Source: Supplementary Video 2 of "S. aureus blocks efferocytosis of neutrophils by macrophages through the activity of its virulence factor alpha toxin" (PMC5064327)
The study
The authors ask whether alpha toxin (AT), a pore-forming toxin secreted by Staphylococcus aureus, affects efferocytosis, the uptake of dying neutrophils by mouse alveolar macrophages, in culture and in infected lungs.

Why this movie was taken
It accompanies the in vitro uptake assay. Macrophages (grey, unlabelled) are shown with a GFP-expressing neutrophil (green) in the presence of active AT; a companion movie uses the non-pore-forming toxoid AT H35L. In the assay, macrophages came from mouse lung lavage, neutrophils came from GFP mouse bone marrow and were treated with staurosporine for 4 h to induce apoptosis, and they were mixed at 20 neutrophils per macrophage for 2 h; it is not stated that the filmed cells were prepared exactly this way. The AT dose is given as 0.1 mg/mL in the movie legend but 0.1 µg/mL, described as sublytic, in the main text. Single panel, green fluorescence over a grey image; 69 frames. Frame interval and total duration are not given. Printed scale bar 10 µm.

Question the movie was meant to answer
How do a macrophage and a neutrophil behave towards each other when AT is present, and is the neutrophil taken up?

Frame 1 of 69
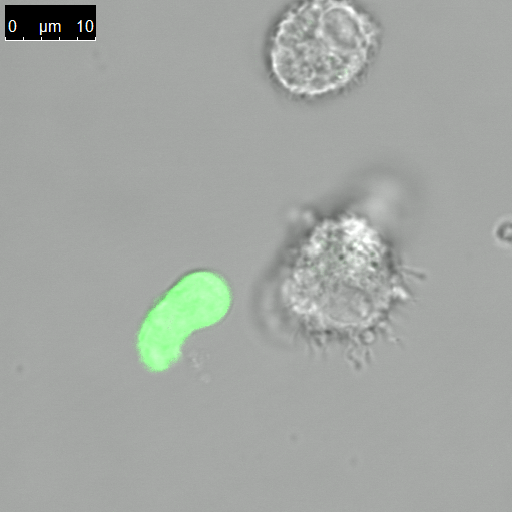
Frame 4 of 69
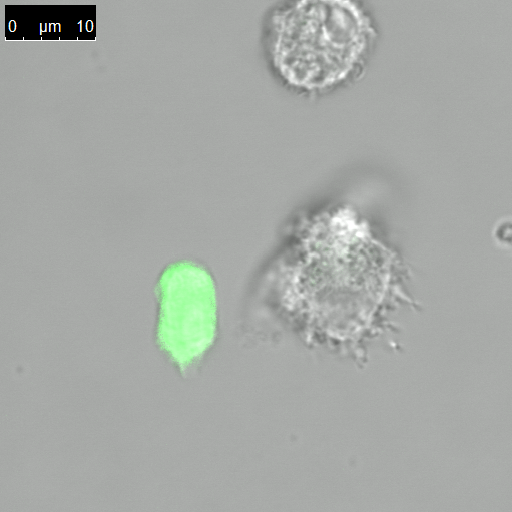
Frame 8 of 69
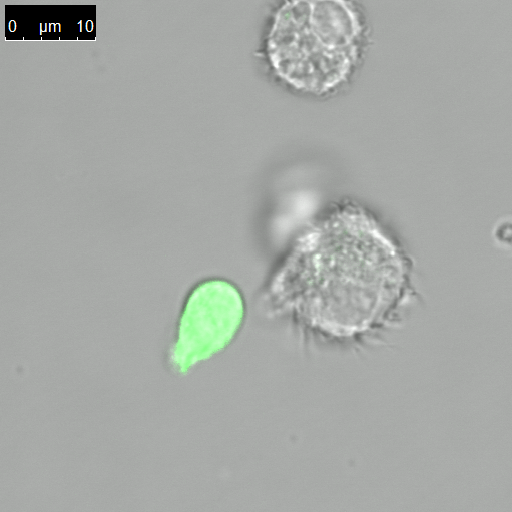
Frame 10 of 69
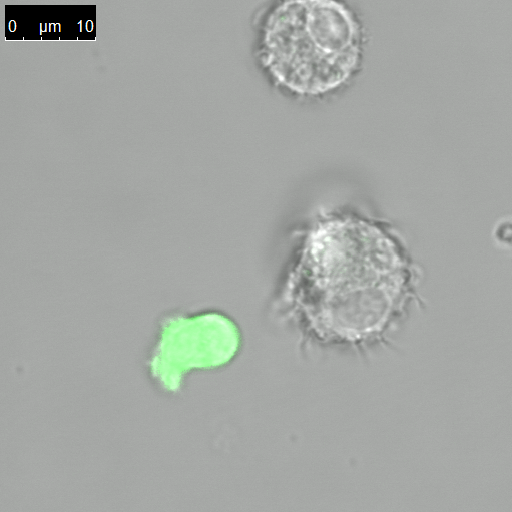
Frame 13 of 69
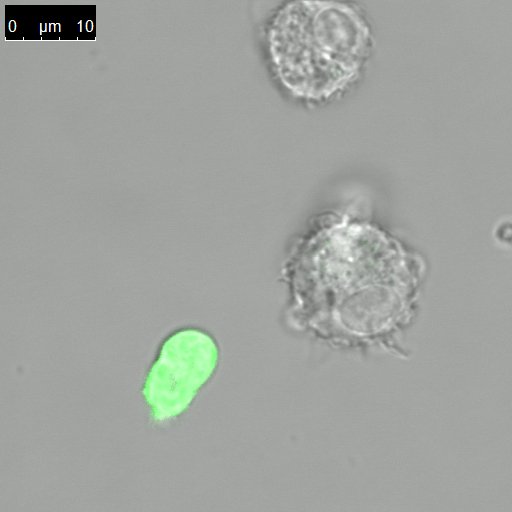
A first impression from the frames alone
The macrophage's ruffling and organelle-rich pole travels about half-way around the cell while the cell stays in place. The earlier notes treat each blurred ruffle as a separate event, but across the whole movie they look like one slow progression. The blurred fold and bright granular region lie on the side near the second macrophage early on (frames 1-24) and shift to the neutrophil-side flank (about 32-49). They end on the side away from the second macrophage (56-69). The nucleus moves in the same rotational sense, from the side away from the second macrophage toward the flank away from the neutrophil, but through a smaller angle. The macrophage centre and an immobile particle at the field edge barely move, so stage drift does not explain it. I infer either a polarity zone travelling around the cortex and carrying organelles, or slow rolling of a poorly spread cell. The unequal angles argue against purely rigid rolling. The active zone does not follow the neutrophil: it is elsewhere at closest approach (31-32), and as the neutrophil moves toward the second macrophage's side the zone moves to the opposite side. An untargeted, circulating protrusive pole could explain why active ruffling never becomes a cup. Whether toxin causes it is unknown.

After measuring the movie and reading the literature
A macrophage's active ruffling side wanders around it
In this film of one stationary macrophage exposed to a bacterial toxin, the ruffling side of the cell swings back and forth and then about a third of the way around, but the path cannot be told from aimless wandering, and one macrophage given inactive toxin also changed its ruffling side.

The movie has one macrophage that can be tracked, so everything here is one of one cell. Its active side does change while the cell stays in place: the centre moves little and an immobile particle shifts by no more than 0.3 pixel. The bright patch turns by 150 degrees net, the blurred fold by about 100, and a separate measure of edge movement by 112.

Two tests went against the first reader's account. First, it is not shown to be one slow progression. The zone swings to and fro during frames 1-42, sweeps counter-clockwise during 43-60, then partly returns. Once steps are grouped, random walks give as large a net turn in 7-28% of trials. Second, the pole is not seen to carry the organelles around. Where the green granules are bright enough to measure, they move about 40 degrees and lag the bright patch by 63 degrees in frames 46-57. They lag the active edge by only about 30 degrees there, and they cannot be measured at the peak of the sweep, so full uncoupling is not shown. The nucleus turns in the same sense by roughly 60 degrees, by eye.

The bright patch follows the blurred fold within about 9 degrees, and late on the nuclear outline shows through it. Refraction by a tall fold is my inference; only a z-stack would test it.

Simple turning in the image plane is unlikely: texture in the mid ring and cortex turns by -23 and +7 degrees, with a working control. Tilt is a serious rival. Granule signal almost disappears around frame 62 and returns by 69, and the nucleus rises to the centre meanwhile.

The zone does not track the neutrophil. It lies 65 degrees off at closest approach, crosses its direction near frame 52, and diverges. This does not explain the absent cup, since the neutrophil is itself motile.

With inactive toxoid, 1 of 2 macrophages also moves its protruding side by about 120 degrees, erratically in between; the other, beside a neutrophil, keeps its active edge there through about frame 325. Toxin is therefore not needed for a front to wander, and whether it alters wandering is untested.

The passages and figures of the paper that I examined do not report the behaviour. The nearest paper opened describes travelling and swinging peripheral ruffles in microglia. What remains is one more example, in a rounded alveolar macrophage, of modest interest.

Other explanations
1. Rolling or tilting of a weakly attached cell about a horizontal axis, as main cause (about 28%). The deciding test, a z-stack, cannot be run. For: granules leave and re-enter focus at frames 57-69, nucleus rises to the projected centre at 56-62, same turning sense, and the unreliable inner ring also turns in that sense. Against: granules change angle only about 40 deg where measurable, mid and cortical texture turn -23 and +7 deg, centre fixed.

2. A persistent circulating polarity wave (about 6%). For: net 102-150 deg, sweep at 43-60. Against: block tests p=0.07-0.28 for net turn, reversals.

3. Independent ruffles appearing at different places (about 4%). For: ruffles elsewhere, e.g. frames 17-20. Against: brightness, fold and edge drift mostly without large jumps.

4. Stage or focal drift (about 2%). Against: particle shift <=0.3 px, steady particle and neighbour sharpness.

5. Toxin-caused loss of targeting, explaining the absent cup. Untested: one cell per situation. In the toxoid movie the cell that reorients is not the one beside the neutrophil, so the movies are not matched; in the AT movie the neutrophil itself is motile.

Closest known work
NEAREST: PMC6705860 (opened by keyword). Crawling microglia, brain macrophages: its introduction says ruffles travel around the cell periphery, and it reports that biased or swinging peripheral ruffles precede turns. Same: ruffling zone shifting along the edge of a macrophage-lineage cell. Differs: spread crawling cells, about 6 s ripples, no toxin or target. Left as new: only that it occurs in a rounded, stationary alveolar macrophage with alpha toxin present (n=1).

PMC3914813 (opened by keyword): model that cites lateral waves around the circumference of spreading cells and a lamellipodium travelling around a circular Drosophila cell after PAK3 depletion.

PMC6432713 (opened by keyword): Ras and PIP3 waves along the periphery of Dictyostelium treated with latrunculin and caffeine; possible mechanism only.

PMC3261183 (opened by keyword): WASp-deficient macrophages have less persistent protrusions toward CSF-1.

PMC4029798 and PMC4342038 (opened by keyword): ruffles, but no circulating front in the passages seen.

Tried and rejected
Inner-ring rotation estimate: failed its imposed-rotation control. Granule-to-bright offset averaged over dim late frames (-106 deg): replaced by usable frames only. First mask-lobe angle and edge-activity angle for the left toxoid cell: unstable or contaminated; the opening-based lobe measure is steadier at both ends but not in the middle. Second AT macrophage: cut by the frame edge. Speed per minute: no frame interval. Segmentation lost area in a few frames (41, 57), so filtered centres were used for edge and texture measures; the bright, fold and granule angles use per-frame centres.

